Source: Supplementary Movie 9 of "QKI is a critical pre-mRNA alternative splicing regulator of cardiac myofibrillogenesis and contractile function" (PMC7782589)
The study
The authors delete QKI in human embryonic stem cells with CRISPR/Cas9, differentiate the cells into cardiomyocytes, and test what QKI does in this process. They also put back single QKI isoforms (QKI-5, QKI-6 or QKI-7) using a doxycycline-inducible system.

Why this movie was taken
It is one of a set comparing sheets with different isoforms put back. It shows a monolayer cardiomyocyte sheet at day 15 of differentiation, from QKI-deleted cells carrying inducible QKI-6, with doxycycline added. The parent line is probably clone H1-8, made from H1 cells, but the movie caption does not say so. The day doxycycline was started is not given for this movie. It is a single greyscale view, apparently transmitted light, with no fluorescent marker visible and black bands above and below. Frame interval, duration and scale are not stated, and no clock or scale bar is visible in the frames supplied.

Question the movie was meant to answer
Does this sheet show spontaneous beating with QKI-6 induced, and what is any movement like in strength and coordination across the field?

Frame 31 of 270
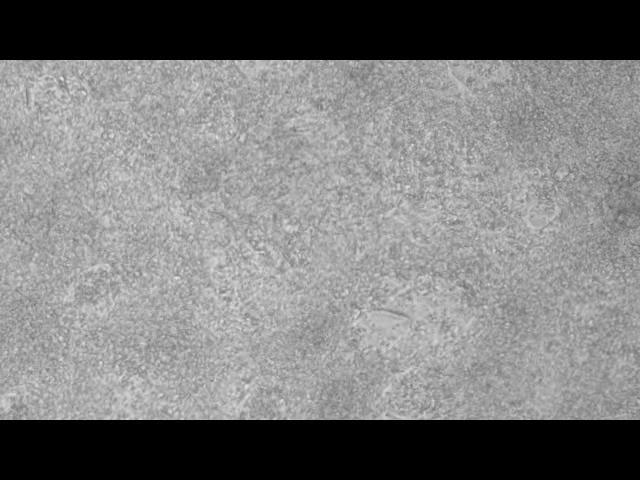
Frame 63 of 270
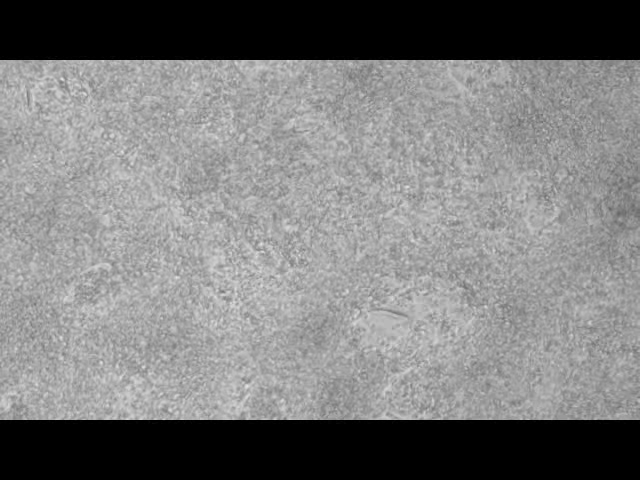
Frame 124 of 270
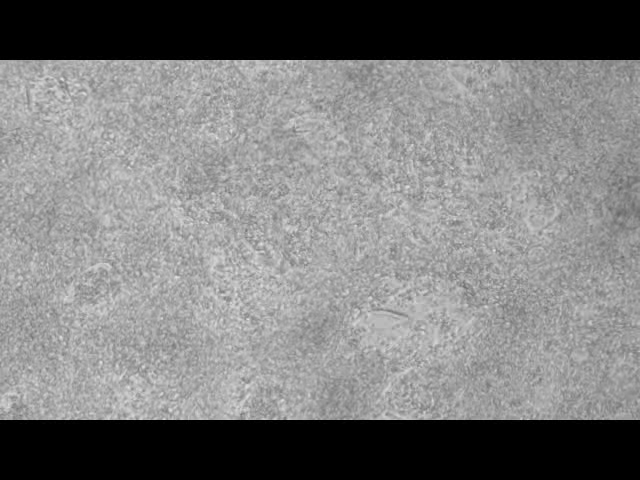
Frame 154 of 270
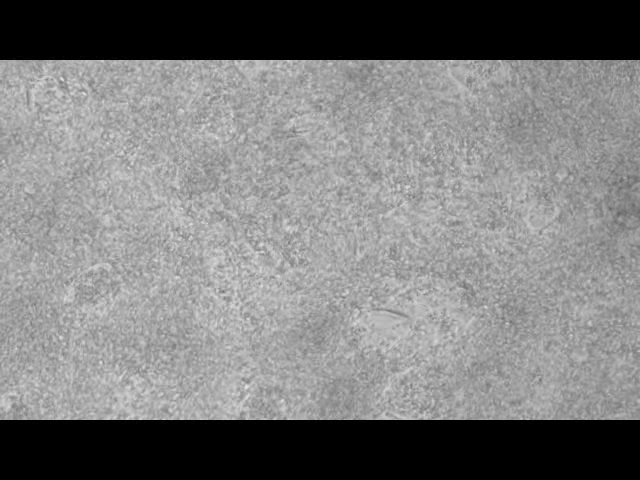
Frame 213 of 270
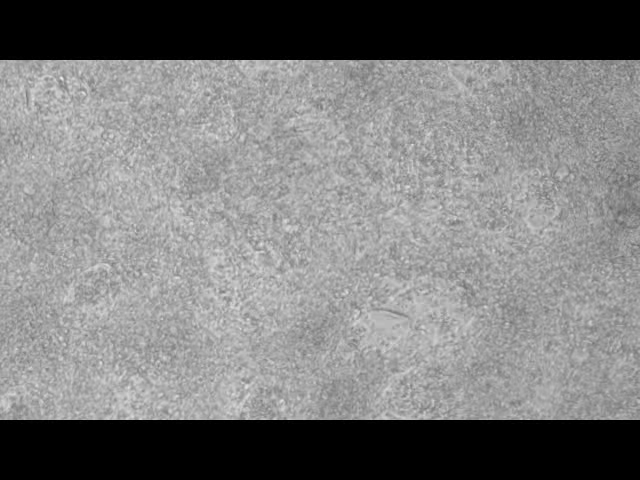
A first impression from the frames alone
The contraction front may cross the field unusually slowly for a coupled cardiomyocyte sheet. In the notes' motion measurements, far-side muscle follows the ridge side by five to seven frames, roughly one sixth of a 30-frame cycle, in the same order each beat. In well-coupled stem-cell-derived cardiomyocyte monolayers, excitation usually crosses a microscope field in a very small part of the cycle. If the field is about a millimetre wide and the cycle about a second (both assumed, as no scale or frame interval is given), the front would be well below typical conduction speeds. QKI-deleted cells carrying QKI-6 might then have poor gap-junction coupling or low sodium current as well as weak sarcomeres, which the notes underplay by calling coupling adequate. The delay may instead be mechanical, with far cells excited on time but building force slowly while being stretched.

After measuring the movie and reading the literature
Contraction crosses this heart-cell sheet as ordered wave
In one filmed sheet of human heart cells lacking most of the splicing protein QKI, all eight measured beats sweep from the lower left to the upper right corner over about a fifth of a beat, but whether the electrical signal is slow, and whether QKI loss is the cause, is untested.

Two things this claim needs could not be had: a clock and scale, and a clean control. What follows is one sheet.

The sheet beats about once every 30.3 frames, and the contraction travels. Lower-left muscle shortens first; shortening then passes the central hub, the edge of the ridge-bearing pale patch and the top, ending in the upper-right corner. Displacement alone could be a tug, so I timed local areal shortening. The far corner follows the lower left by 7.0 frames (6.1-8.0, eight of eight beats), 23% of the cycle, with intermediate regions between. Ten hand-chosen regions give 81 px per frame; an automatic map gives 76. The reader's 5-7 frames holds for the whole diagonal, less for ridge to far side (3.5).

The video is heavily compressed, but beats at opposite refresh phases give the same delay, 7.3 and 6.8 frames, and a synthetic simultaneous beat gives no lag. Some measures did not show the order: relaxation and stretch-peak times, all-trace strain correlation and coarse strain.

Is it slow? The front would cover about 2,400 pixels per beat. With an assumed 2 um pixel and 60-120 beats per minute that is 5-10 mm/s, against about 35 mm/s in normal day-18 sheets. Probable, not shown.

Why? Slow force development cannot carry most of it: the far patch is already 6.4 frames late at 20% shortening. Regionally longer excitation-contraction delay stays open: the paper reports such a delay in the knockout, and contraction order can depart from excitation order. Detours and simple immaturity may add. Nothing here measures junctions or sodium current.

Does it depend on QKI? Unproven. One of five other movies, the H1-8 knockout, gives a similar gradient by one method (90 px per frame, R2 0.77), weakly by others. The H1 and QKI-5 sheets have small motion lags, but strain timing failed there, and H1 may have a gradient of its own.

The paper labels this beating weak and asynchronized and, in what I searched, reports no propagation. Its gels add a lead: with QKI-6, TTN splicing recovers while ANK3 and AKAP9 remain mostly mutant-like. Ankyrin-G anchors Nav1.5 (established knowledge), so a separate QKI-5-dependent conduction defect can be tested. Slow conduction with a sarcomere mutation is known, and adult QKI-deleted mice had an unchanged ECG.

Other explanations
1. Excitation on time, contraction late in some regions (excitation-contraction delay, calcium release): about 25%. For: longer E-C delay in H1-8 at day 30 (Fig. 2D, p = 0.05); RYR2 and CACNB1 splicing stay mutant-like with QKI-6; contraction order need not follow excitation order (PMC7511828); relaxation here is not ordered. Against: order fits a plane over ten regions.

2. Slow force build-up under stretch, the reader's alternative: about 7% as main cause. The farthest patch shortens more slowly (20-80% in 3.5 versus 1.6 frames) and is pre-stretched, but is already 6.4 frames late at 20% shortening and 8.2 at 80%, so it adds about 2 frames. A latent delay before any shortening is not excluded.

3. Normal local speed made slow by detours round pale holes and the passive centre, or ordinary day-15 immaturity, without QKI: about 15%, and may contribute to the favoured reading.

4. Codec, drift, duplicates: under 3%.

5. Slowed playback or a very wide field: unlikely, not excluded.

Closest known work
Nearest for the observation: PMC7511828 (opened), motion vectors plus electrodes in hiPSC-CM sheets; excitation spreads in one direction, contraction order can differ; 0.19-0.23 m/s in old sheets. Not QKI.
Nearest for the speed: PMC5339708 (opened), hESC-cardiomyocyte monolayers, about 35 mm/s at day 18, up to 120 mm/s at day 28; electrical, normal cells.
Nearest for the mechanism: PMC11381919 (opened), a MYH7 mutation lowers Cx43 and sodium-channel proteins and roughly halves conduction velocity.
PMC9299844 (opened): rigid dishes give mixed shortening, stretch and delayed transients in normal sheets; supports the mechanical rival.
PMC10202634 (opened): adult cardiac Qki deletion, poor contraction, ECG unchanged; speaks against.
Left as new: only an ordered contraction wave in one QKI-6-rescued QKI-deleted sheet. Two searches (titles and abstracts) found no paper on QKI and conduction in cardiac sheets.

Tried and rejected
Cross-correlating all strain traces: mixes passive stretch with shortening, R2 0.14. Strain timing in Movies 1 and 8: whole-field translation and macroblocks, R2 0.01-0.05. Coarse 200-px strain: whole-frame lags; weak even here (R2 0.21), scattered in Movie 8, a possible gradient in Movie 1. Relaxation and stretch-peak timing: not ordered. Even/odd correlation as evidence of a wave: dropped, as it is high wherever blocks are chosen for repeatability. Scale from texture autocorrelation: falls within 3-4 px, cannot fix scale. One run gave no output, one failed on a print error. Frame rate not recoverable from decoded frames.

